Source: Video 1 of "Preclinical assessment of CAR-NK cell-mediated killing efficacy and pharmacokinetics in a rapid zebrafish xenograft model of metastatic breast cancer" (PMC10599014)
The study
The authors inject human breast cancer cells, then human NK-92 immune cells carrying a chimeric antigen receptor (CAR), into the circulation of young zebrafish, to test whether the fish can be used to assess CAR-NK cells in vivo.

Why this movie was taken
To watch the two cell types together in a living host. MDA-MB-231 cancer cells, which express PD-L1, carry GFP (green). NK-92 cells with a CAR against PD-L1 were labelled before injection with the membrane dye PKH26 (red). Cancer cells were injected into the Duct of Cuvier at 2 days post fertilization, and NK cells at the same site about 2-2.5 h later. Imaging of the anaesthetised, agarose-embedded fish began about 1 h after that. The host is probably wild type (AB); this is not stated for this movie. Single panel: tail region, spinning disk confocal, z-stacks every minute. A title card opens the file; the printed clock ends at 00:59:00 (read as 59 min). Scale bar 32 µm.

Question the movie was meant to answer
How do the red and green cells behave over time in the tail, do they interact, and does either cell type change?

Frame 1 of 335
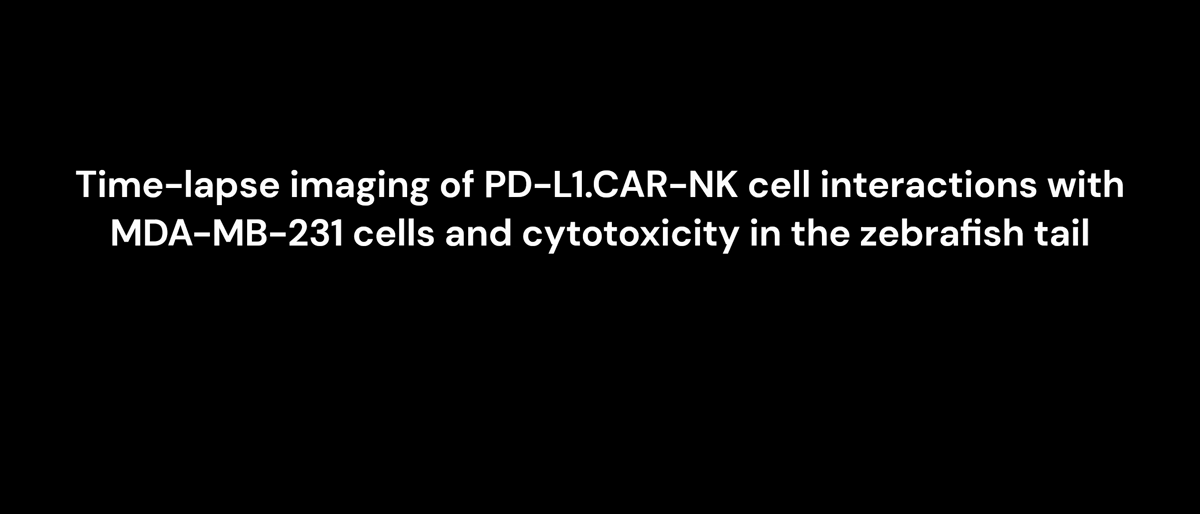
Human breast cancer cells and engineered human killer cells share the circulation of a zebrafish larva here. The MDA-MB-231 cells carry cytoplasmic GFP, so a cell keeps its signal while its membrane holds and should lose it if it is lysed. They display PD-L1, the ligand the CAR on the NK-92 cells is built to bind. In culture, CAR binding makes an NK cell stop, form a synapse, turn its lytic granules toward the target and release perforin and granzymes; death follows within minutes to hours. PKH26 sits in NK membranes, so it reports where those membranes are, including any fragments shed or eaten by host macrophages, but not whether the cell is activated.

Both cell types entered through the Duct of Cuvier, and blood flow carries such cells to the tail, where large tumour cells typically lodge in narrow vessels. The experiment asks whether NK cells reach them there, stay in contact and damage them.

The opening frame is only a title card, so no cell can be assessed yet. Its word "cytotoxicity" is the authors' interpretation. By the protocol, the NK cells have had about an hour in the fish, so contacts may already exist when imaging begins.

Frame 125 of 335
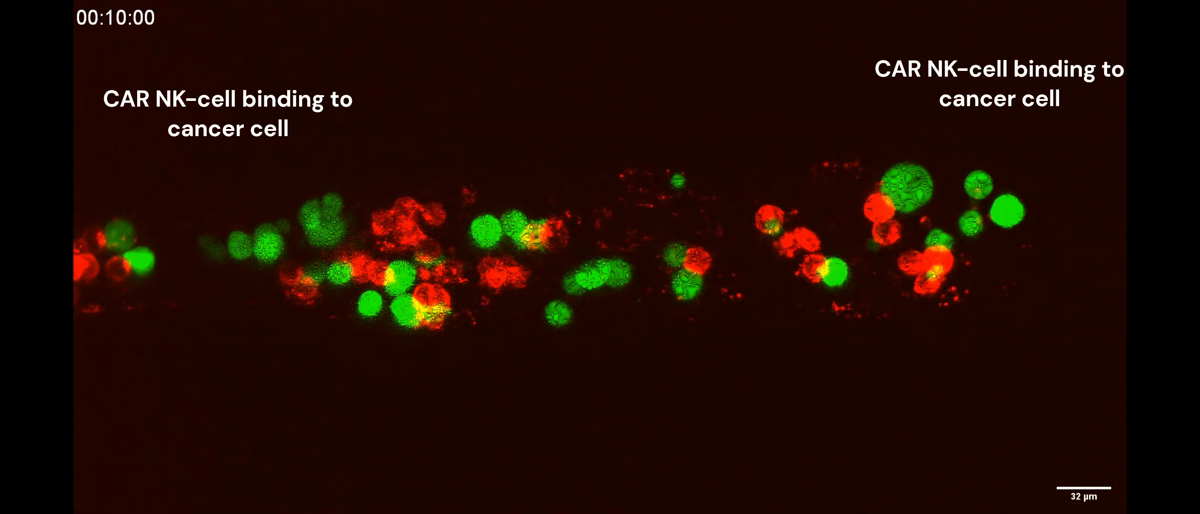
Ten minutes into imaging, many CAR-NK cells already sit against cancer cells, so the two populations have reached the same stretch of tail. Both lie in a narrow band along its length, probably because the caudal vessels trapped these large human cells. The cancer cells are mostly round and GFP-filled, as expected for arrested cells that have not spread, and most still hold their cytoplasm.

Several NK cells press against cancer cells, with the two labels overlapping at the border. CAR–PD-L1 binding could hold them there, as the authors' captions say, but crowding in a vessel would also do so, and overlap in depth can mimic contact. Lasting pairing would favour adhesion.

PKH26 specks between cells are probably shed NK membrane or debris, some perhaps inside host macrophages. GFP brightness varies even among cancer cells without a visible NK partner, so dimness alone does not show killing; the fine pitting may be a processing effect.

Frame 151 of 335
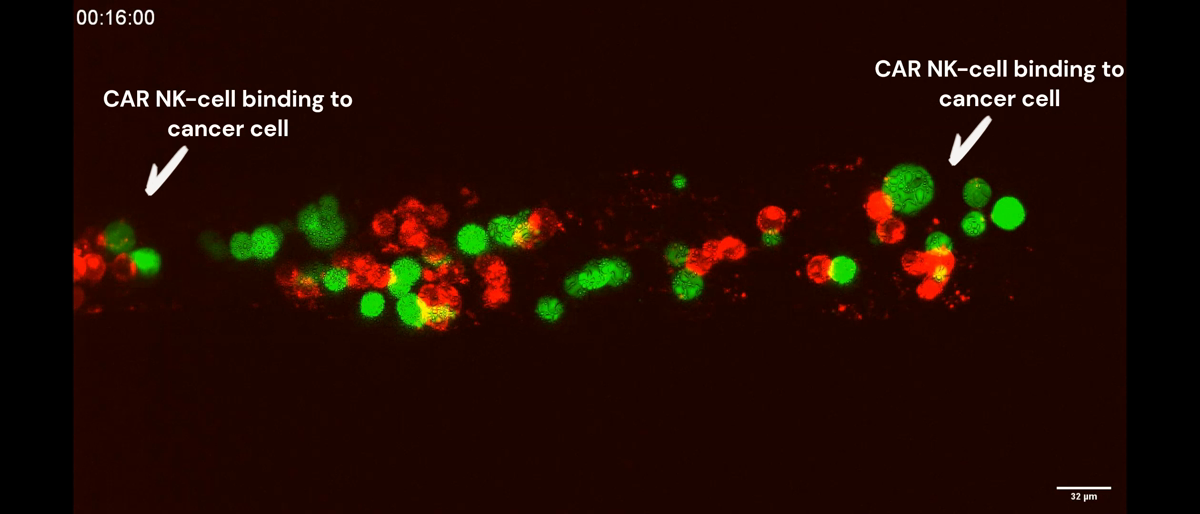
The CAR-NK cells are now behaving in two ways: some hold their partners while at least one travels. The NK body between two NK–cancer pairs leaves that spot, looks compact at about 14 minutes, then stretches out again beside an NK cell already touching two cancer cells. It covers roughly 40 µm in six minutes, mostly between 13 and 15 minutes at up to about 20 µm per minute. The changing shape suits amoeboid crawling, driven by actin, but a burst this fast suggests that flow helps. Its two lobes at the start mean it may be two NK cells moving together. Its route cannot show that it sensed a target.

By contrast, the NK cell on the largest cancer cell stays put, and another stays with its bright partner as the pair shifts slightly. Their label overlap narrows, so part of it was probably overlap in depth. Pairing that lasts while a neighbour moves off favours adhesion over crowding, but does not prove the CAR is responsible.

The contacted cancer cells keep their GFP and outline, so no lysis is evident yet. A smaller cancer cell next to the largest, with no whole NK cell on it, has started to dim slightly since about 12 minutes.

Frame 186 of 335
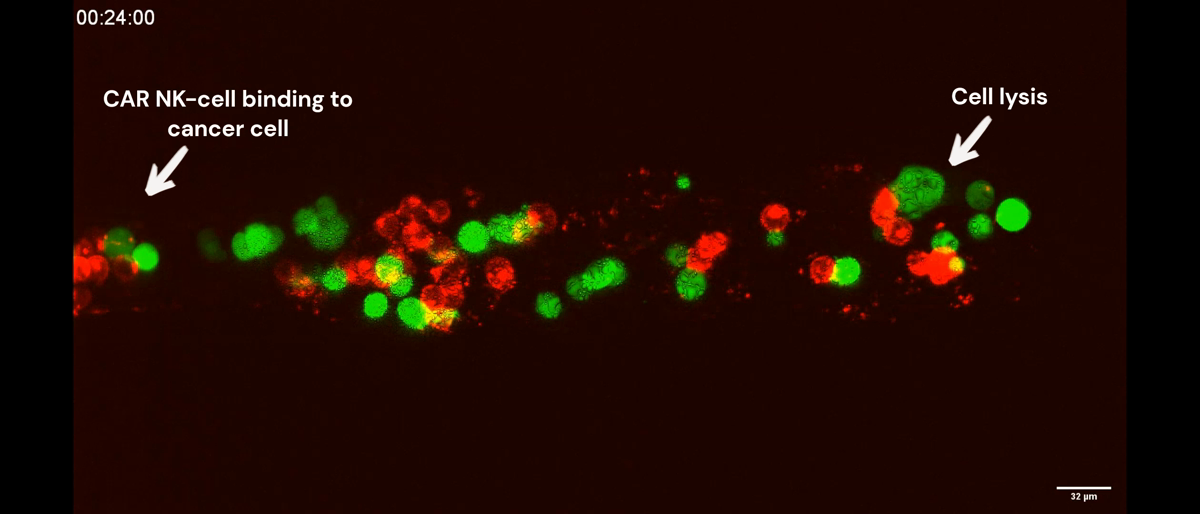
The largest cancer cell abruptly loses its tense, round shape while its CAR-NK partner is still attached, the first sign of possible killing. It stays nearly spherical through 23 minutes, then becomes lopsided and soft-edged by 24 minutes as the NK cell flattens along its border. After at least 14 minutes of contact, this fits perforin and granzyme damage disrupting the membrane and the actin cortex beneath it. Most GFP remains, but a faint haze now lies just beyond its far edge, where there was none a minute earlier, so cytoplasm has probably begun to leak. The authors' "cell lysis" label thus marks the start of membrane failure rather than completed lysis. Pulling by the NK cell or a squeeze within the vessel could also deform it, so lasting GFP loss would be the stronger test.

The smaller cancer cell beside it has meanwhile faded smoothly to about half of its 12-minute brightness without a visible whole NK partner, so a slower loss is under way there.

The travelling NK body contracts against its NK neighbour by 19 minutes and stays, so its movement has paused. In the nearby NK cluster, a small body with both labels shifts to the edge. It may be a cancer-cell fragment with NK membrane, or simply overlap in depth.

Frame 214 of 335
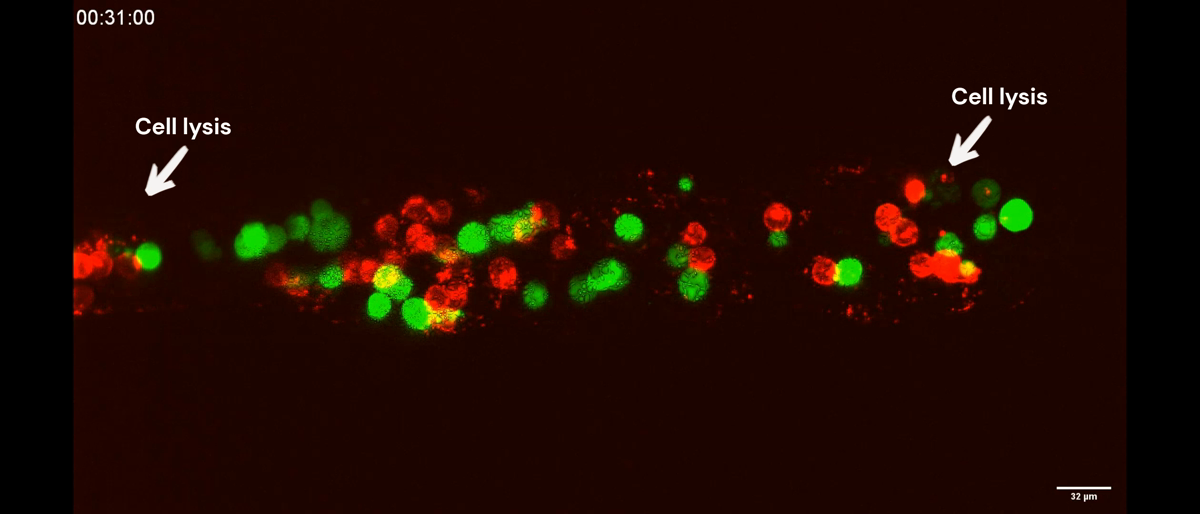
The largest cancer cell now loses nearly all its cytoplasm within a minute: its GFP collapses between 24 and 25 minutes, leaving a faint ghost in place through 31 minutes. Neighbours stay bright, which argues against bleaching, and the ghost argues against the cell being swept away. The preceding deformation was therefore probably the start of membrane rupture. A loss this sudden fits lytic death, with perforin as the likely trigger, though mechanical bursting remains possible.

Its NK partner separates from its NK neighbours and rounds up beside the remnant, so it survives the encounter. PKH26 specks later appear on the ghost, perhaps shed NK membrane or a host macrophage.

A second contacted cancer cell, in the NK group at the opposite end of the band, keeps its GFP until 27 minutes, then loses most of it in about three minutes, leaving small GFP scraps among PKH26 specks. The bright cancer cell beside it does not fade, so lysis is likely, but slower than the first. Several other partnered cells remain intact, so contact alone does not set the timing of death.

The travelling NK body resolves into two NK cells by 28 minutes: probably a pair that had overlapped, although division is possible. By 31 minutes one is missing there, and a cancer cell and an NK cell appear nearby, probably carried by flow.

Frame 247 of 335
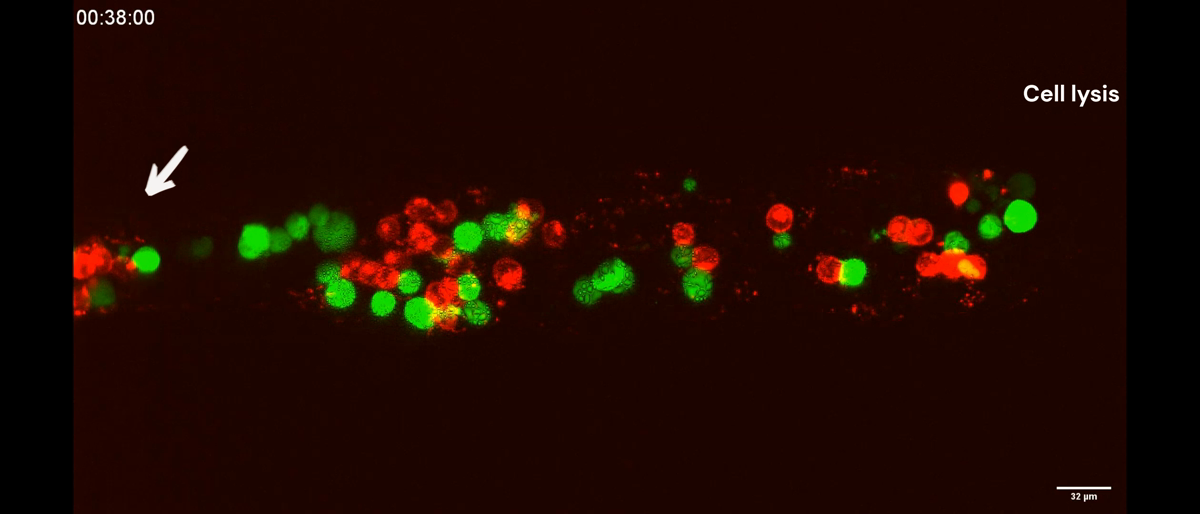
A CAR-NK cell and its cancer cell now survive a shared displacement, a stronger hint of adhesion than resting side by side. At the edge of the central cluster, a dim cancer cell and the NK cell touching it are torn loose and travel about 110 µm between 32 and 36 minutes to the NK group at the opposite end of the band. They cover nearly 50 µm in one minute, so flow must carry them, yet they arrive together.

The remains of the lysed cancer cell disperse to faint scraps by 36 minutes. Its attacker drifts slowly, then jumps about 14 µm between 36 and 37 minutes, moving about 25 µm in all. A PKH26 speck and the fading cancer cell shift the same way, so flow or pressure probably moved them; this is not clear crawling toward a new target.

That fading cell pales further after the jump, with no whole NK cell attached. The authors' new lysis label seems meant for it, but such gradual loss suggests a slow leak or earlier damage; a depth change may add to the last step. GFP fragments appear near the neighbouring NK pair at 37 minutes, probably cancer-cell debris.

Elsewhere, a bright cancer cell vanishes between 31 and 32 minutes without a ghost while another appears in the central cluster: probably relocation, not death. Another slides about 50 µm off an NK cell it overlapped, favouring overlap in depth or a short contact. Several pairs stay attached, their cancer cells still bright.

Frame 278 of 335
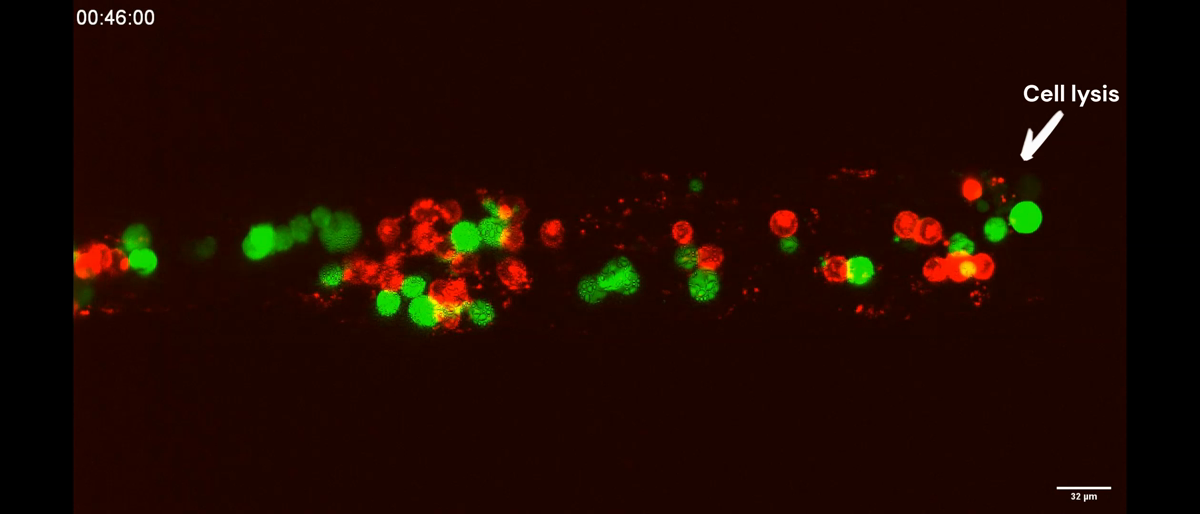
Blood flow or pressure still seems able to dislodge trapped cancer cells, so a vanished cell is not necessarily a killed one. Between 40 and 41 minutes, a bright GFP cell at the edge of the central cluster disappears without a ghost, and a dimmer one appears beside the NK group at the near end of the band. It is probably the same cell, moved about 130 µm along the vessel and now lying at a different depth. It comes to rest where the second lysed cell had been, a place empty of whole GFP cells for about ten minutes, so it is a newcomer and not that cell recovering.

A cancer cell touching NK cells inside the cluster shifts at 45 minutes and is gone by 46, leaving no remnant. In that same minute a faint GFP body is caught over the near-end NK group. That is probably the missing cell in transit, so displacement is more likely than lysis.

The GFP fragments released earlier now settle on NK cells: one at the edge of the isolated pair's NK cell by 41 minutes, another on the neighbouring NK pair. NK membranes may hold debris, though uptake cannot be seen.

The pale cancer cell at the far end keeps fading to near background while its bright neighbour does not, which fits a slow leak of cytoplasm. The authors' lysis arrow now points at it, though no whole NK cell is attached. Several other NK–cancer pairs persist with their GFP retained, reinforcing that lasting contact does not guarantee quick killing.

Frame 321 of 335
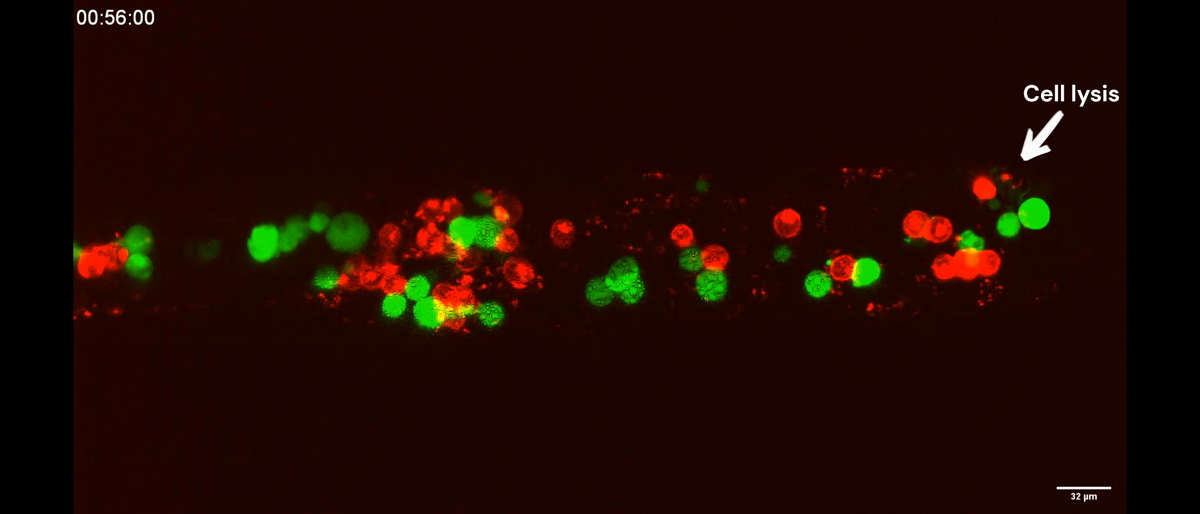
A circulating or newly dislodged cancer cell apparently lodges beside an existing pair, so the CAR-NK cells can still meet new targets. A blurred GFP body, probably a cell moving during the scan, appears near the far-end NK pair at 52 minutes and is gone a minute later, when a pitted cancer cell overlaps the NK cell of a stable pair about 60 µm away. By 56 minutes it has moved off slightly with its GFP intact, while the NK cell keeps its original, bright partner. A chance encounter therefore does not necessarily become lasting adhesion.

Several NK cells smear together at 51 minutes, then recover their positions and shapes, which suggests a twitch or pressure pulse rather than crawling.

The leaking cell is now almost undetectable beside its bright neighbour, supporting slow membrane failure. A small round GFP body lying over the nearby NK cluster loses more than half its signal between 50 and 56 minutes, while the lobed cancer cell touching the same cluster does not. It may be another leaking target or an engulfed fragment. In the NK group at the near end, the bright cancer cell beside the NK cells also dims by about a third from 50 minutes, but stays whole, and the newcomer next to it holds its GFP. Both declines gather pace around the twitch, so a depth shift could explain them. Most other pairs persist without evident lysis.

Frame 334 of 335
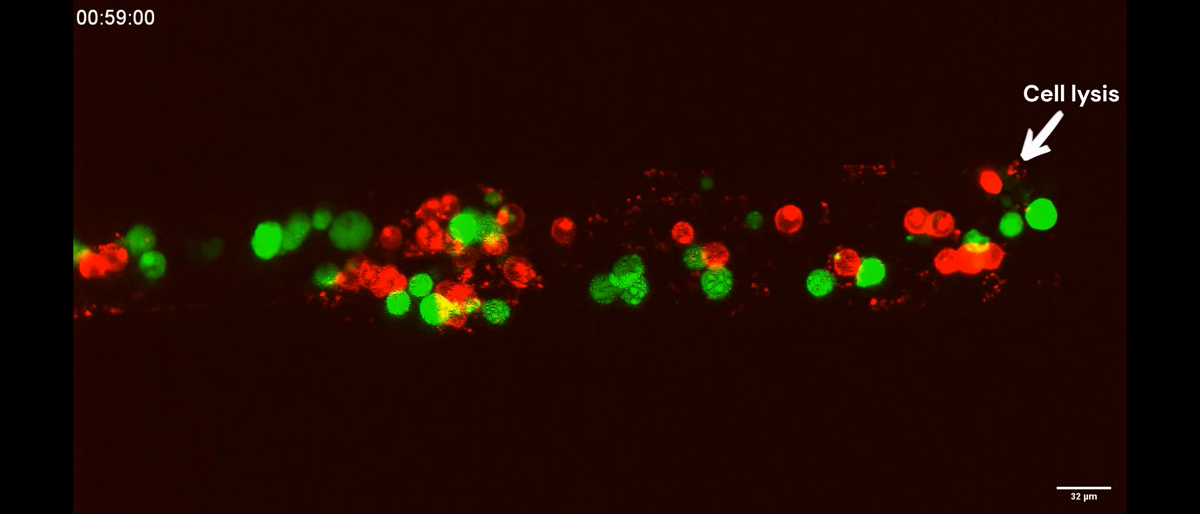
The system ends mostly in lasting contact, with no abrupt lysis in these last three minutes. The far-end cancer cell lying on three clumped NK cells keeps a lobed outline and its GFP, and its overlap with them sharpens into a crescent. This fits a flattening contact, although a tilt or depth change could look the same. The separate small GFP body over those NK cells fades further, to less than a third of its earlier brightness. Since the lobed cell beside it does not fade, bleaching is unlikely; it could be a leaking target, debris being broken down, or a body moving out of depth. At the near end, the dimming cancer cell also loses a little more signal but remains whole.

The neighbouring NK–cancer pair holds. A small GFP fragment at the NK cell's edge shifts over its margin, so it may be bound cancer-cell debris; overlap cannot show uptake.

A small, dim cancer cell disappears between 58 and 59 minutes while a similar one appears about 27 µm away, probably displaced rather than killed.

Overall, one contacted cancer cell gives strong evidence of lysis, a second gives fair evidence, and a few fade more slowly, while most cancer cells keep their GFP for the hour. Without cancer-only or CAR-free NK controls here, this movie cannot show that the CAR caused those losses.

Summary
Human cancer cells and PD-L1 CAR-NK cells, probably trapped in the tail vessels, form contacts that mostly last; only a few cancer cells seem to fail. Many contacts exist by 10 minutes. One NK body, perhaps two cells, travels about 40 µm at 10–16 minutes and separates into two NK cells by 28. The largest cancer cell stays round under NK contact until 23 minutes, deforms by 24 as a faint GFP haze appears outside it, and loses nearly all its GFP by 25. Its ghost stays in place and then disperses by 36 minutes, fitting sudden membrane rupture, probably by NK perforin and granzymes. The attacking NK cell survives and is later displaced. A second contacted cancer cell, in the NK group at the opposite end of the band, loses its GFP over 27–30 minutes and leaves scraps, so lysis is likely there too; a different cell arrives in its place at 41 minutes. Another cancer cell with no visible whole NK partner fades steadily from about 12 minutes and is nearly undetectable after 40. Two more GFP bodies dim after 50 minutes, possibly through depth. Flow or pressure also relocates cells, including one NK–cancer pair that travels about 110 µm together. Most cancer cells retain GFP at 59 minutes.

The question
The movie answers it partly. Contact between the two cell types is well supported: many NK–cancer pairs hold for much of the hour (frames 125, 151, 278 and 334), although overlap in depth could mimic some contacts, and one pair stays together while being carried along (frames 219–238). Change is clear in one cancer cell, which deforms under its NK partner and then loses its GFP in place while neighbours stay bright (frames 186 and 214). A second loss in place is fairly convincing (frames 200–214). Slow fading elsewhere (frames 151–334) is weaker evidence. NK cells change shape, move or get displaced, with no clear NK death. Killing through the CAR is not shown: there is no death marker, no CAR-free NK control and no cancer-only control here. In the study's other movie, a lodged cancer cell stays GFP-bright for about three hours as an NK cell approaches, but that is one cell in another fish.

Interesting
Cancer cells may lose their cytoplasm at different speeds: one within a minute, one over about three minutes, another over nearly half an hour. This could mean rupture versus a small leak or slower death. I am fairly sure the speeds differ, less sure why. A membrane-impermeant DNA dye with a caspase reporter, imaged faster, would separate these.

Lasting contact often leaves cancer cells intact; one isolated pair keeps its bright partner from 10 to 59 minutes. Low PD-L1, failed granule release or simple trapping could explain this. Killer T cells, too, often need several sublethal hits on a solid-tumour cell, with death hours after first contact (PMC8410835), so an hour may be too short. I am confident of the persistence, not the cause. PD-L1-knockout targets, CAR-free NK cells and reporters of calcium and lytic granules would test it.

PKH26 specks lie on the ghost and on the fading cell at 31 minutes, and GFP fragments come to rest on NK cells after 37 minutes. The specks could be NK membrane left on damaged targets, or host macrophages carrying NK debris and clearing remains. A similar lipophilic dye probably leaks from labelled cells into host tissue in zebrafish xenografts (PMC10353338), so free dye is possible too. I am unsure, since depth overlap is possible. A macrophage reporter fish and a genetically encoded NK membrane label would distinguish them.

